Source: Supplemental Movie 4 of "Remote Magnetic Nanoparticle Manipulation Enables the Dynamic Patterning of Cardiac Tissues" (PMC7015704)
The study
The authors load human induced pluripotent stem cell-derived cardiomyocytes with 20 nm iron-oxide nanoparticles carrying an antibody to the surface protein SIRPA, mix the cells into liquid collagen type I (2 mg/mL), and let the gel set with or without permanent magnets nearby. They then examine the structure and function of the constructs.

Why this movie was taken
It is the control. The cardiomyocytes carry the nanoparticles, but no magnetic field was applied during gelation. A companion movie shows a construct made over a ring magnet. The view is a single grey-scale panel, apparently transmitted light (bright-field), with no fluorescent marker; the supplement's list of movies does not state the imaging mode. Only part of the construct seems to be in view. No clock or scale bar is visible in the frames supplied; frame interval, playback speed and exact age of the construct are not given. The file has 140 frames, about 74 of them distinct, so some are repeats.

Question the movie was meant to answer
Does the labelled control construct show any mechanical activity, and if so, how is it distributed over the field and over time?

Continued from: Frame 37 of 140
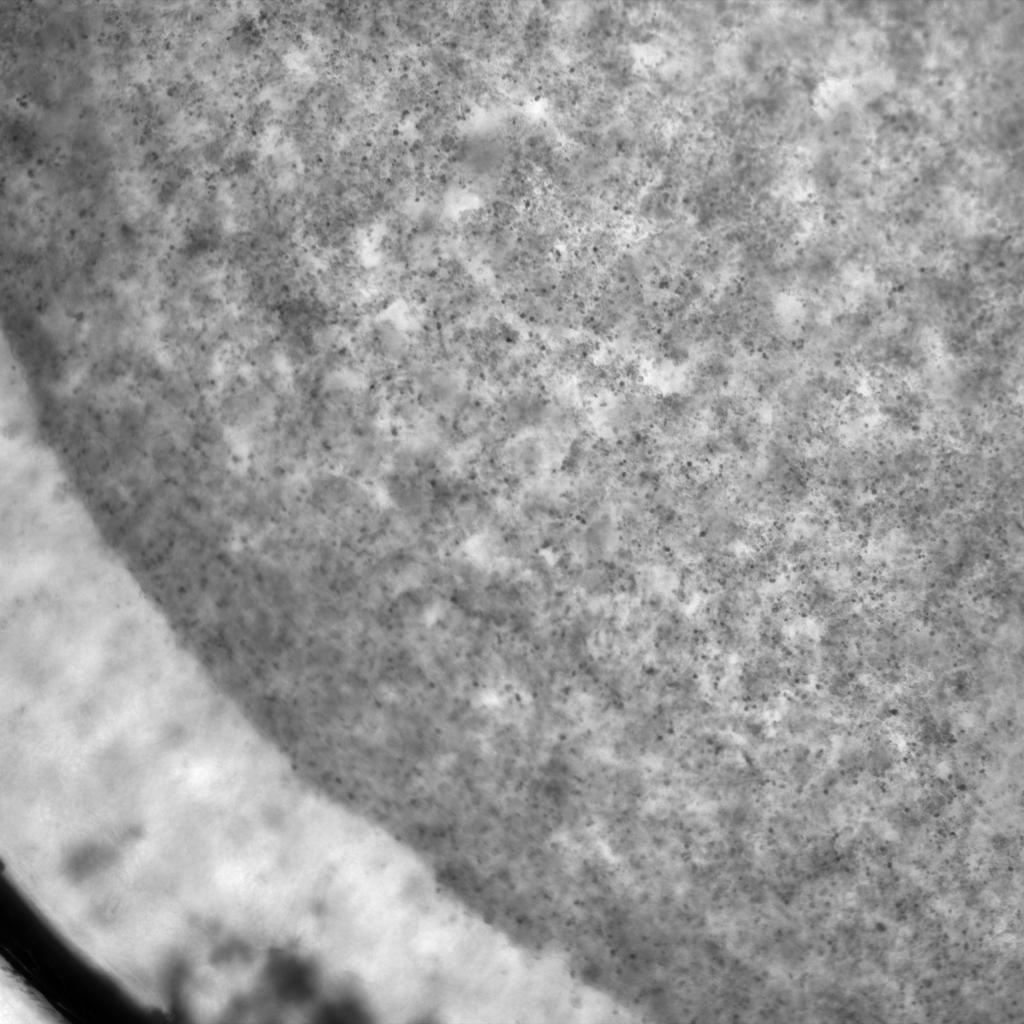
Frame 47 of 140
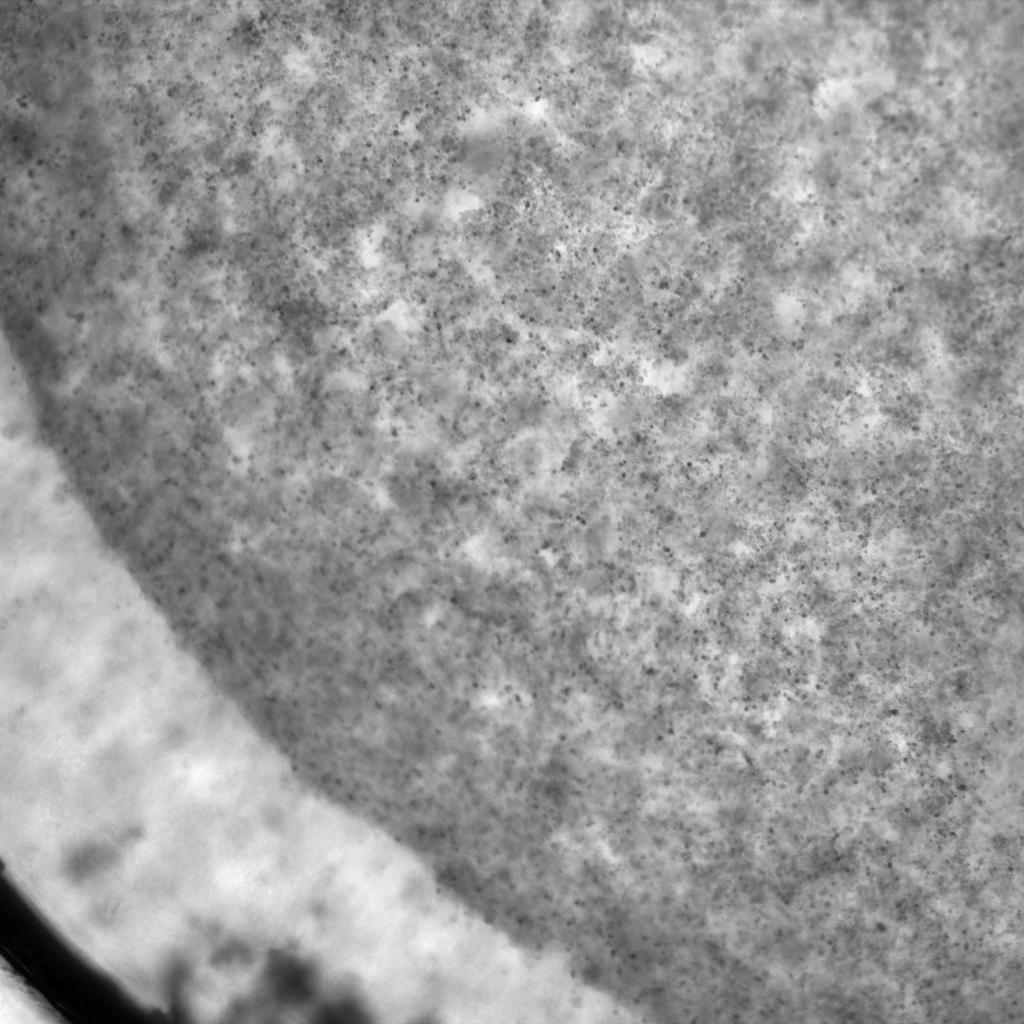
The construct completes a fourth contraction, strengthening the case for a repeating trigger. The upper interior ends its outward slide at about frame 38, returns along the rim by 43, and is already sliding out again over frames 44 to 47. The visible tissue is smallest near frame 42 and largest again near 47, once more a 10-frame cycle with strokes of about equal length and no rest between them.

Calcium probably falls during the outward slide, and a new transient then re-engages cross-bridges for the return. At frame 47 the tissue lies close to its position at 37, so the collagen recoils elastically, with little remodelling or lasting compaction over this interval. The delay across the field holds: gel near the upper rim is most shortened at about frame 40, the centre at 42, deeper tissue at 43 and the far side at 44. A delay that keeps its direction from beat to beat suggests that excitation takes the same route each time. The wall alone stays still; the rim moves with the tissue.

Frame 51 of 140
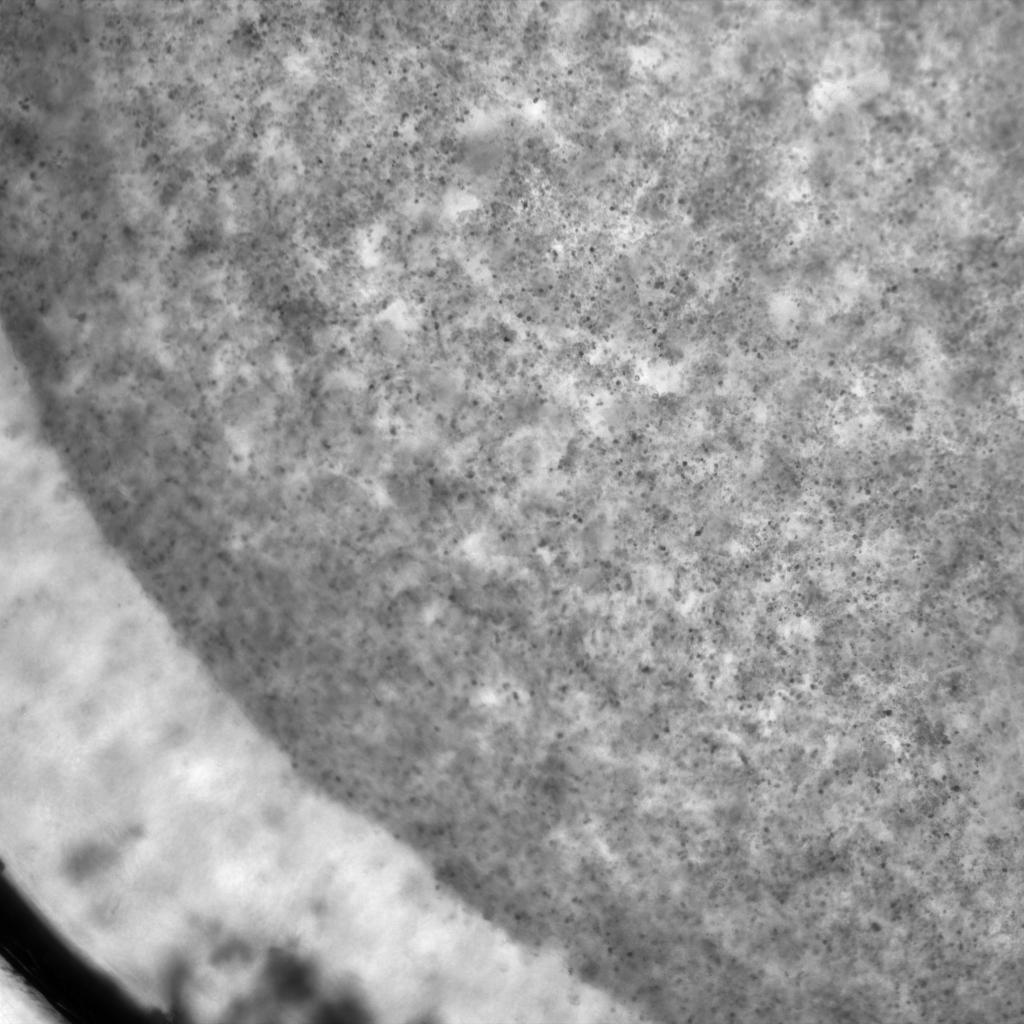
The construct turns from relaxation into its fifth contraction, with the deep tissue drawn toward the rim. The upper interior ends its outward slide at about frame 48 to 49 and is returning quickly by 51. Deep tissue on the far side moves toward the rim throughout, by about 0.6% of the field's width, and the centre and the lower interior join it. The visible tissue, largest near frame 47, steadily loses area. The wall stays fixed.

Gel near the upper rim shortens first and is at its smallest by about frame 50, while the deep far side is still lengthening until about 49. So the deep tissue is probably being pulled toward the rim by cells that have already contracted there, rather than recoiling on its own. Movement toward the rim in one place is therefore not a sign of relaxation; the local change in area is the better guide to which cells are pulling. The order fits an action potential reaching the upper rim before the deep cells, with the collagen passing the pull ahead of it.

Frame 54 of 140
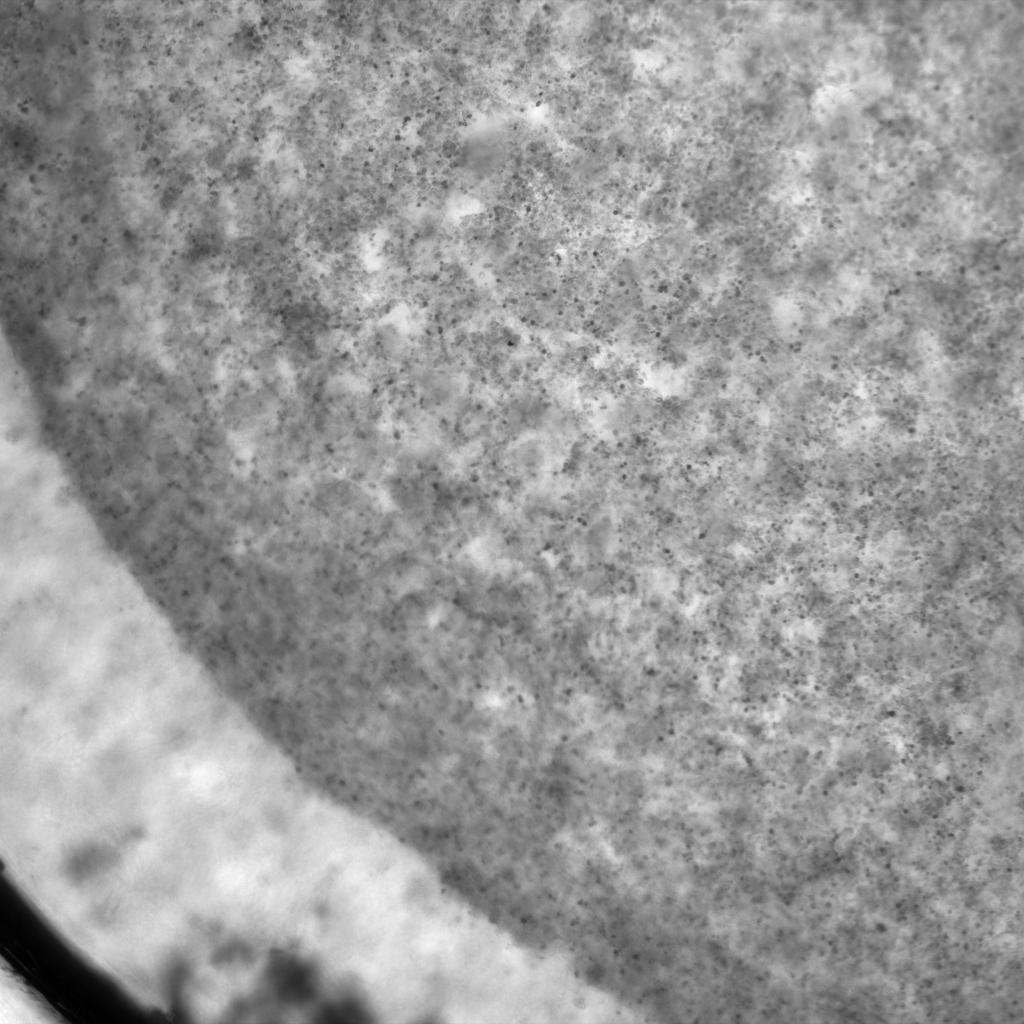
The construct reaches the peak of its fifth contraction. The upper interior finishes its slide along the rim, away from the upper end, at about frame 53 and hardly moves at 54. Visible tissue is smallest near frame 52, about 10 frames after the previous minimum. Deep tissue on the far side is at its closest to the rim at 51 to 52 and then swings away from it, while the lower interior is still moving away from the rim at 54. The rim moves with its neighbours and the wall stays put.

The peak is passed from place to place. Gel near the upper rim has already begun to lengthen, the centre and deep interior are most shortened at about frame 53, and the far side at 54. Cross-bridge force is thus probably highest in a moving band of cells rather than in the whole tissue together. The steady interval favours a repeating trigger, and the repeated order favours spread of excitation through the tissue. Elastic drag would carry neighbours along but should not delay them this much.

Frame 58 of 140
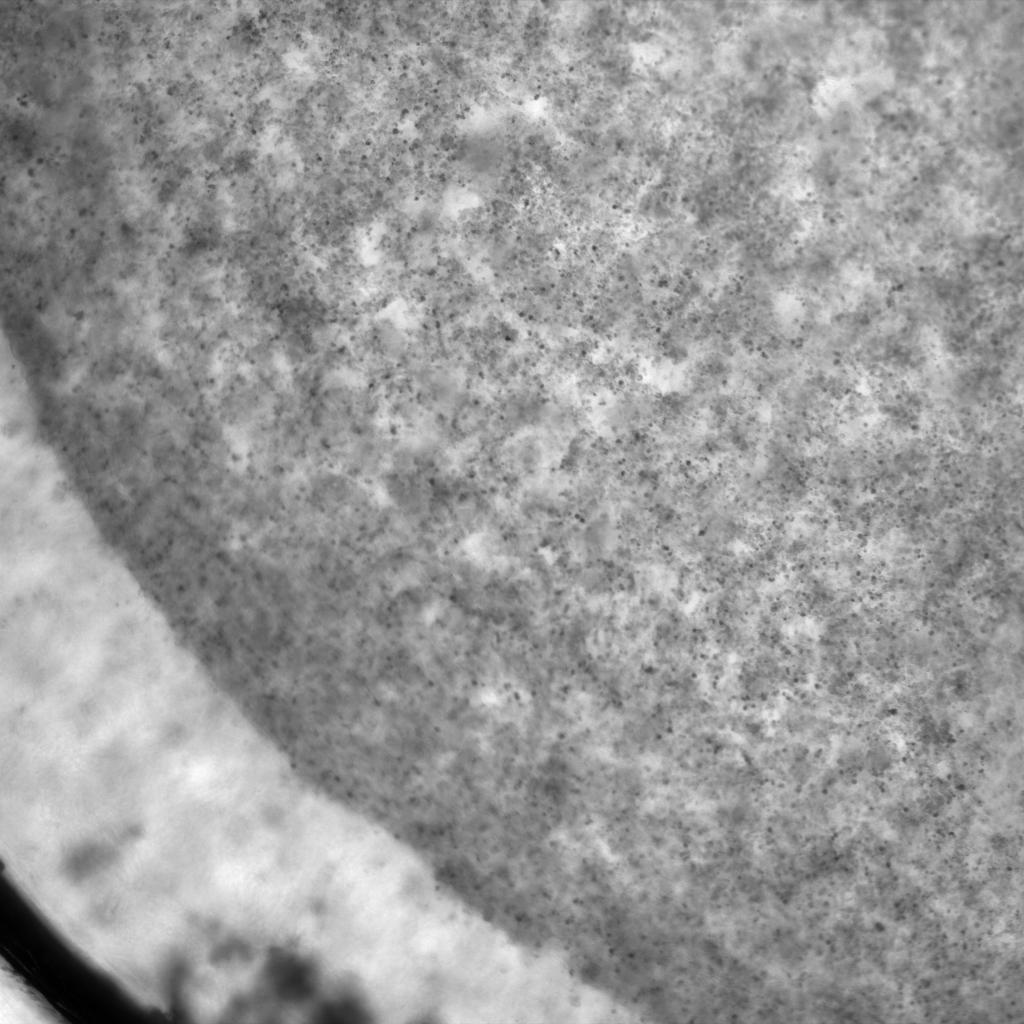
The construct relaxes after its fifth contraction. The upper interior turns at about frame 53 to 54, then slides steadily toward the upper end of the rim, almost completing its excursion by 58. Deep tissue on the far side swings away from the rim until about 57, so gel on the two sides separates. The visible tissue is largest near frame 57. The lower interior and the rim move through a similar distance, and the wall stays still.

On this reading calcium is being pumped back into the sarcoplasmic reticulum and out of the cells, cross-bridges let go, and the collagen acts as a return spring. Patches within the upper interior turn within about a frame of one another, but across the whole field the delay is visible: gel near the upper rim is fully lengthened at about frame 55, the centre at 58. Relaxation therefore follows the same path as contraction, as expected if each cell contracts for a similar time after excitation reaches it. No hold is seen at the turn.

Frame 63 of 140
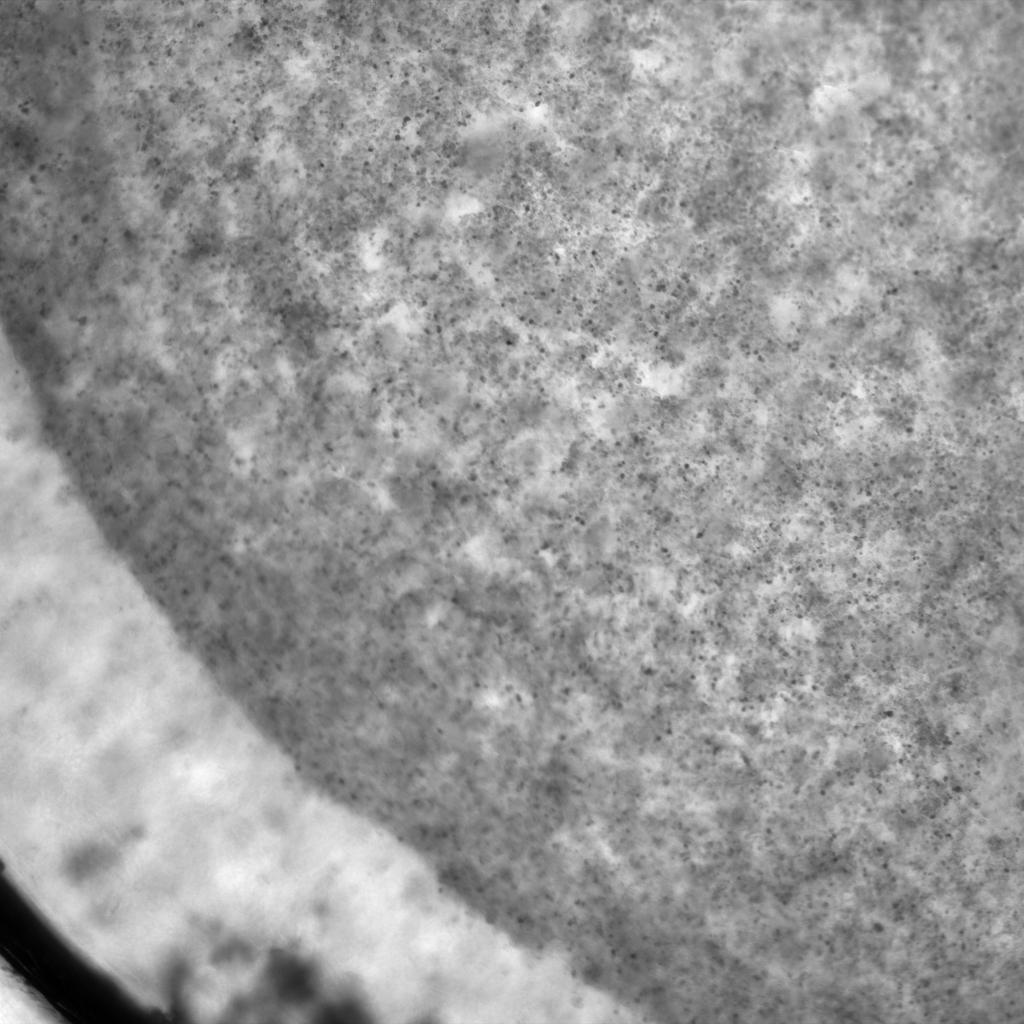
The construct contracts a sixth time, and the tissue again converges. The upper interior turns at about frame 59 and slides steadily along the rim, away from its upper end, from 60 to 63. Deep tissue on the far side swings toward the rim until about 62, so the tissue between shortens. The visible area is smallest near frame 63. The rim and the lower interior move with the rest, and the wall stays fixed.

Recoil would more naturally spread tissue apart than draw it together from two sides with a loss of area, so a new calcium transient probably re-engages cross-bridges here. This fits the deep tissue's approach to the rim around frame 51, also seen as the gel lost area. The stroke starts about 10 frames after the last, keeping the rhythm regular, though the unknown frame interval prevents a rate. Gel near the upper rim is again first to be fully shortened, at about frame 60, and the centre follows at 63. Matrix drag could still hide quiet cells within this wave.

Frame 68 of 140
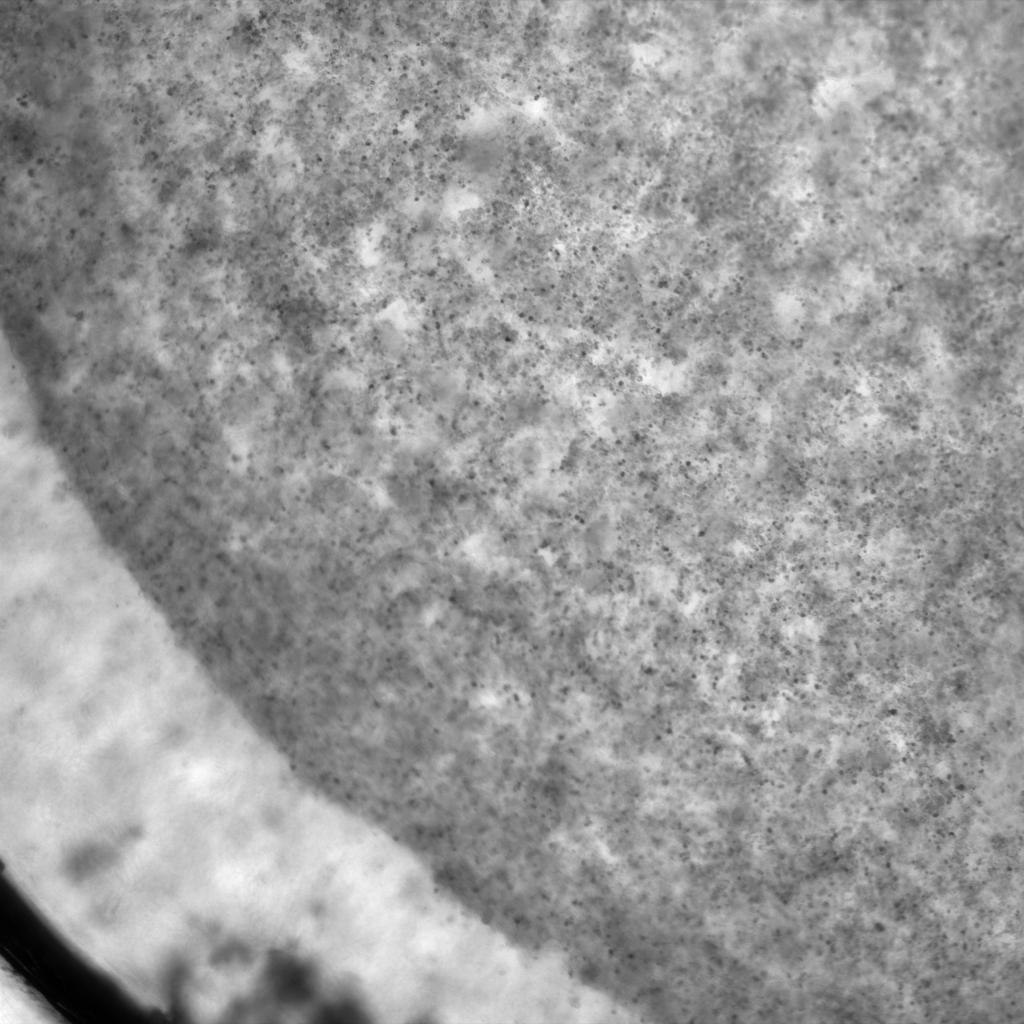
The construct relaxes after its sixth contraction, and the tissue that converged now spreads apart. The upper interior turns at about frame 64 and slides back toward the upper end of the rim through 68. Tissue on the deep far side swings away from the rim until about 67. The visible area is largest near frame 68. The lower interior first continues away from the rim to about 65 and then comes back, so it ends near where it began although it has moved throughout. The rim moves too; the wall does not.

Opposed movement with a gain in area is what release of contractile tissue should produce, and it repeats the pattern around frame 27. Calcium is probably being cleared and cross-bridges detaching while the strained collagen recoils. The regions do not let go together: gel near the upper rim is fully lengthened at about frame 66, two frames before the centre. That delay points to sequential activation, although viscous collagen could contribute to it.

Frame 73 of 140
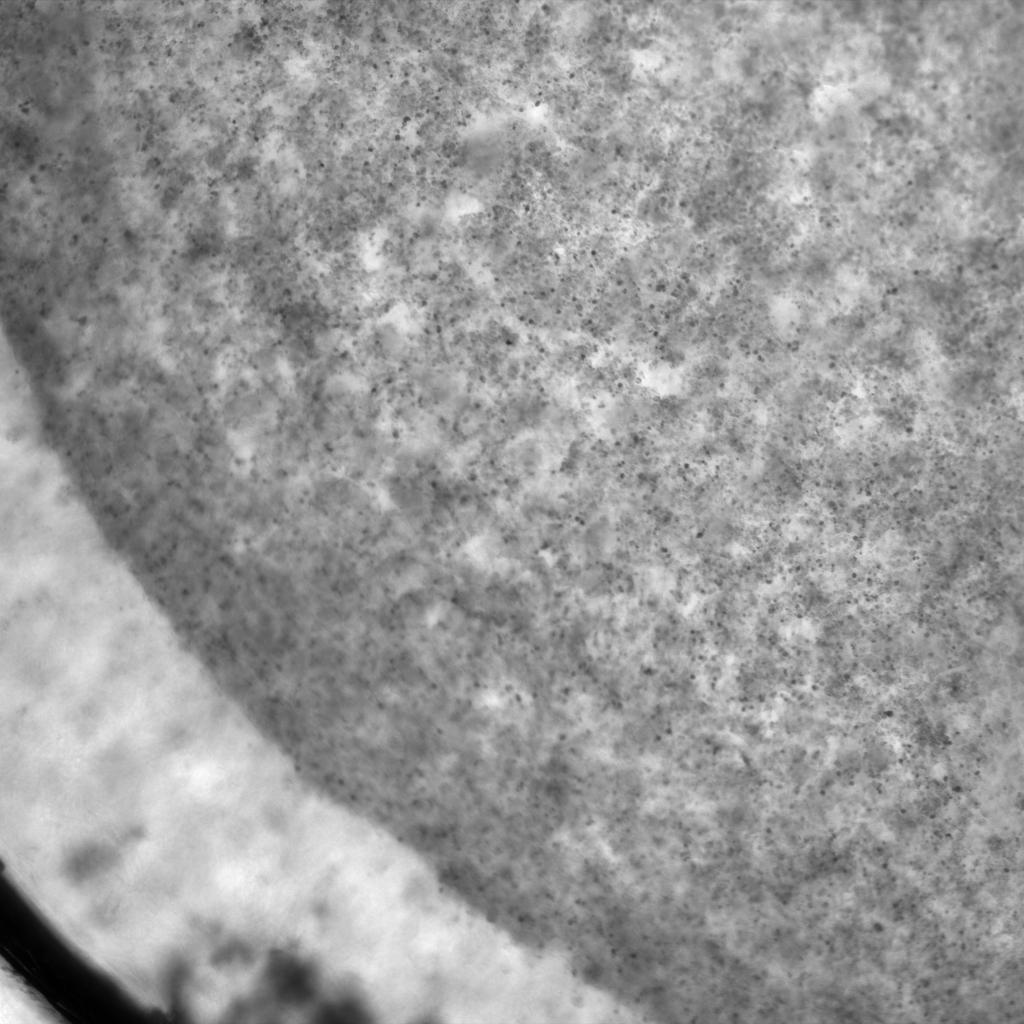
The construct contracts a seventh time. The upper interior ends its outward slide at about frame 69 and then slides along the rim, away from its upper end, from 70 to 73. Deep tissue on the far side swings toward the rim until about 72, so the tissue between shortens, and the visible area is smallest near frame 73. The lower interior moves toward the rim to about 70 and is coming back by 73, through a range similar to that of the upper gel. The wall stays fixed.

This convergence recurs about 10 frames after the previous stroke, as active shortening on a repeating trigger would predict: probably a new action potential and calcium transient, with cross-bridges loading the collagen. The stroke lasts as long as the relaxation before it. Gel near the upper rim is again the first to be fully shortened, at about frame 71, and the centre follows at 73. The constant order suggests a stable route of excitation rather than beat-to-beat wandering of activity.

